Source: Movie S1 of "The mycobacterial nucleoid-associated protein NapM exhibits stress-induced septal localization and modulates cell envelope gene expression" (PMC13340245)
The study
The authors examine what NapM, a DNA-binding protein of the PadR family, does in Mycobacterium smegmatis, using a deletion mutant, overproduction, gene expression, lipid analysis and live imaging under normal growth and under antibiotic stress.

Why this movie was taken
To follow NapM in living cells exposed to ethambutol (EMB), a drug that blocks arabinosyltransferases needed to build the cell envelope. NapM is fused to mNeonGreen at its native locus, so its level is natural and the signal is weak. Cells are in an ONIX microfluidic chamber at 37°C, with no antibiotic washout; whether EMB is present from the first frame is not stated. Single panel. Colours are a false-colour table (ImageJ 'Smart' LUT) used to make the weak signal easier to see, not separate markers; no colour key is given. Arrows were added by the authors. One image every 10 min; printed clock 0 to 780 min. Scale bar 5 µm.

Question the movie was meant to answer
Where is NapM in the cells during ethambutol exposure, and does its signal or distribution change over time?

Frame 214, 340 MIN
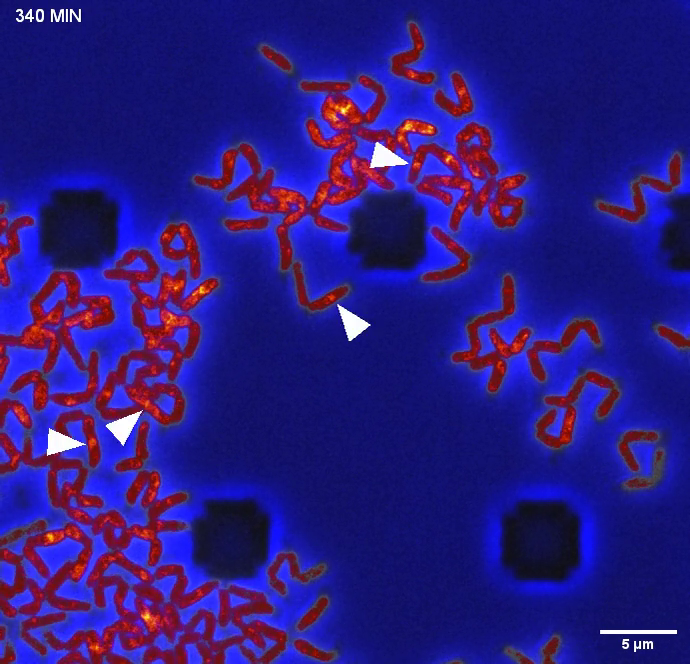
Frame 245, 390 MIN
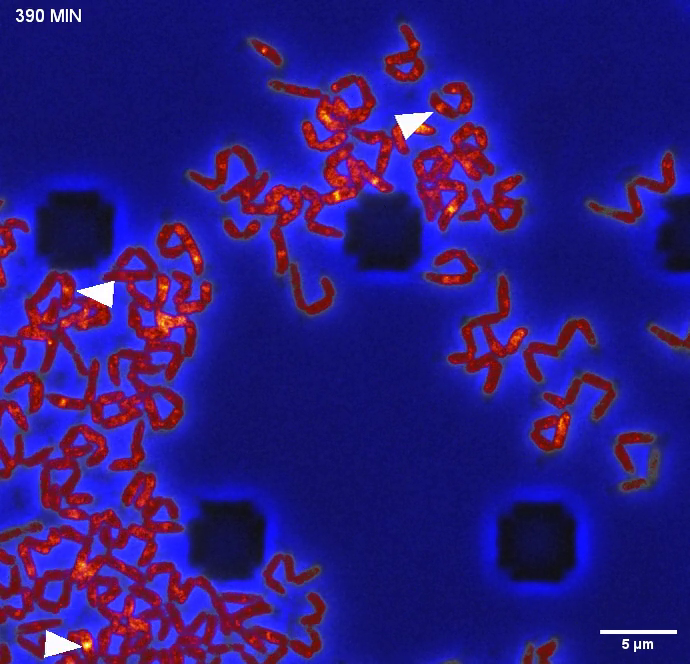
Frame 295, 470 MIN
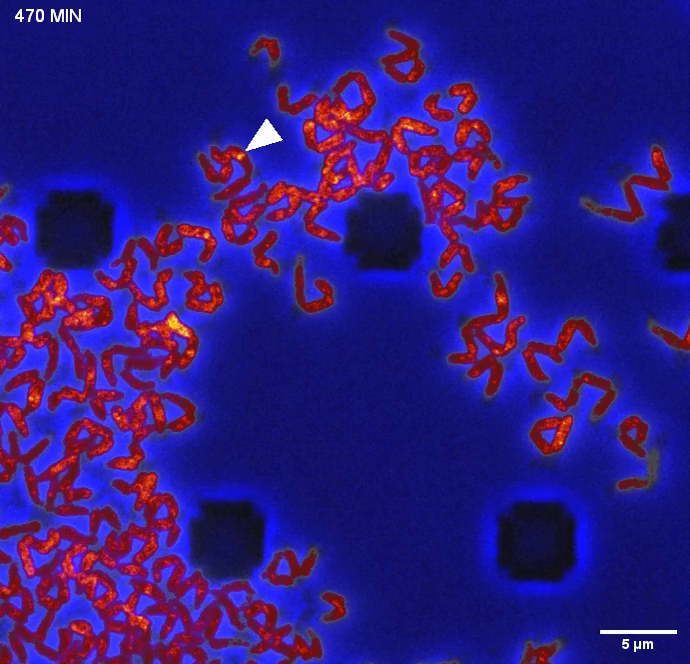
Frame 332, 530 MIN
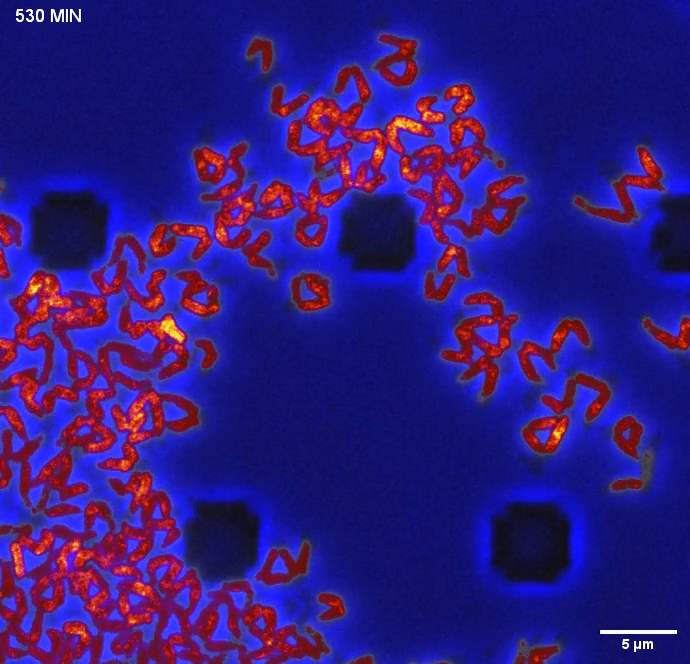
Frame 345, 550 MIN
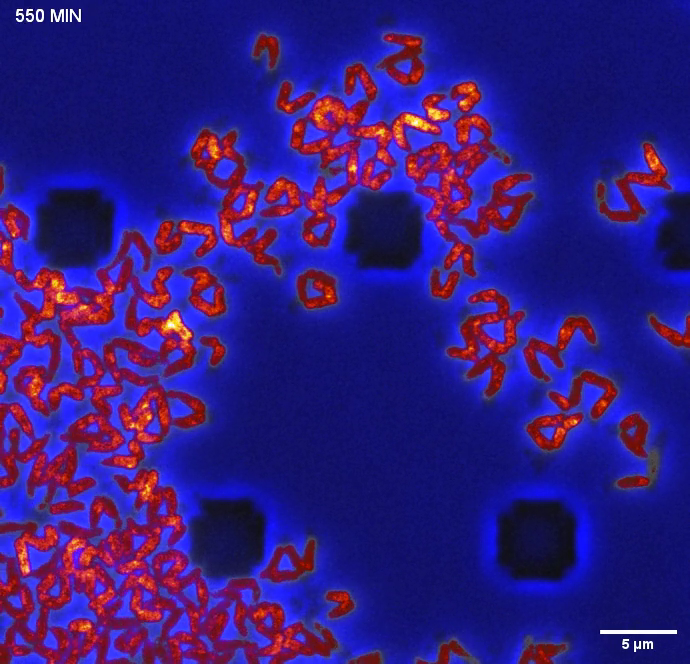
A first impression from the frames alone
NapM gathers into a spot or cross-cell bar where the cell later snaps, then the spot is lost. Frames: many cells carry a bright spot near midcell, fold at that place, and lose or weaken the spot within one or two images (350-390, 390-440, 470-520, 550-580, 640-710 and 770-780 min). In the left arm of the upper colony the signal sharpens into a bar at 410 min, and the cell folds there by 420. Knowledge: V-snapping follows completion of the septum. Inference: a PadR-family DNA-binding protein gathers at the late septum or on DNA beside it, which its expected role along the chromosome would not predict. It could mark trapped DNA, bind a septal partner, or act in separation. Some folds show no spot (420 and 550 min), so it is not shown to be required.

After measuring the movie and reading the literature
Drug-stressed mycobacteria mark their division site with NapM
In mycobacteria exposed to ethambutol, the protein NapM often collects at the place where a cell is about to split and is lost around the time the two halves snap apart; the source paper already reports and measures this.

Mycobacteria divide by building a cross-wall and then separating abruptly, so the daughters snap into a V. The first reader saw NapM gather at the future snap site and then vanish. For many cells, that is what the pixels show.

The missing tests come first: there is no free-mNeonGreen control, no septum or DNA label in this movie, and no marked start of the drug. Where NapM goes can be checked; what holds it there cannot.

In zoomed series, the lone V's right arm carries a spot from 340 to 370 min and has folded by 380; both arms of the bent cell and the left arm of the upper colony behave alike. After correcting for jitter, 4 of 5 isolated late folds had a peak of at least 1.4 times the cell median within the last three images, and 0 of 7 early folds did. Four of those late cells were the reader's choice, so I took six more folds from cell outlines alone and then looked at the signal: 4 of 6 had a spot, one was doubtful and one had none. Bright patches also appear away from the fold up to an hour earlier. The mark is therefore common, not universal, and a patch alone predicts nothing.

The effect repeats in Movie S2, in plain grey, where all 6 folds I followed were preceded by a band or spot. This argues against a colour-table artefact. Movie S3 is too blurred for an independent count. An apparent midcell excess there before the drug followed cell width rather than DivIVA, so I withdraw it.

The source paper reports all of this. Its title announces stress-induced septal localization; its text gives durations of 40-50 min, says the signal disappears immediately after V-snapping and cites this movie. It adds septal dyes, DivIVA colocalization and interaction tests; Figs S13-S15 show triclosan, durations and a predicted complex. Main Figs 5 and 6 could be read only as legends.

One leftover is small. In 1 of 6 Movie S2 bands the signal went 20 min before the fold was seen, with one half brightening, and one Movie S1 cell lost its peak one image early. The other five bands lasted to the last image before folding, though one had faded. The finding is real, its septal reading is supported, and it is already published in this paper.

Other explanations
1. Display or LUT artefact: about 3%. Same bands in grayscale Movie S2.
2. Optical pile-up, thickness or focus: about 5% as the main cause. Bands precede bending and are narrow in Movie S2; but no free-mNeonGreen control, and in Movie S3 green midcell excess does follow apparent cell width, so thickness matters in that movie.
3. NapM on DNA trapped by the septum: about 10%. No DNA marker here. Fig. S10 shows NapM on the nucleoid in E. coli, so NapM can follow DNA; the authors' DivIVA data favour a protein partner but do not exclude DNA.
4. Selection by arrows or reader: inflates frequency. The shape-first sample gives 4 of 6 rather than near all.

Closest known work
PMC13340245 (opened): the same finding in the same movie, with durations and loss at V-snapping. Left as new: nothing established.
PMC8233713 (opened, passages): nucleoid protein Rv3852 binds Wag31/DivIVA and affects its polar placement; same partner, different protein and no septal finding in the passages read.
PMC6377630 (opened by keyword; no relevant passage on septum or localization returned): abstract says NapM is stress-induced and antagonises DnaA in M. tuberculosis.
PMC10714820 (not opened, abstract only): DivIVA-ParA-PapM; related theme.

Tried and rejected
Withdrawn: septal NapM before the drug in Movie S3. One cell had midcell green 1.43 x flanks at 90 min and folded by 130, before the '+ EMB' label at 140. But green swings between 0.96 and 1.43, its two highest values (50 and 90 min) fall on the two widest midcell outlines (1.24), and it does not rise when DivIVA rises from about 1.3 to 3. Thickness or noise explains it.
Fixed-coordinate profiles missed the visible bent-upper spot (1.17-1.20) because of jitter; replaced by registered ones. Spliced frames rejected: regular holds.
A Movie S2 band from about 410 to 550 min, past washout, is long against 50 +/- 23 min, but Fig. S14A plots an outlier near 190 min.

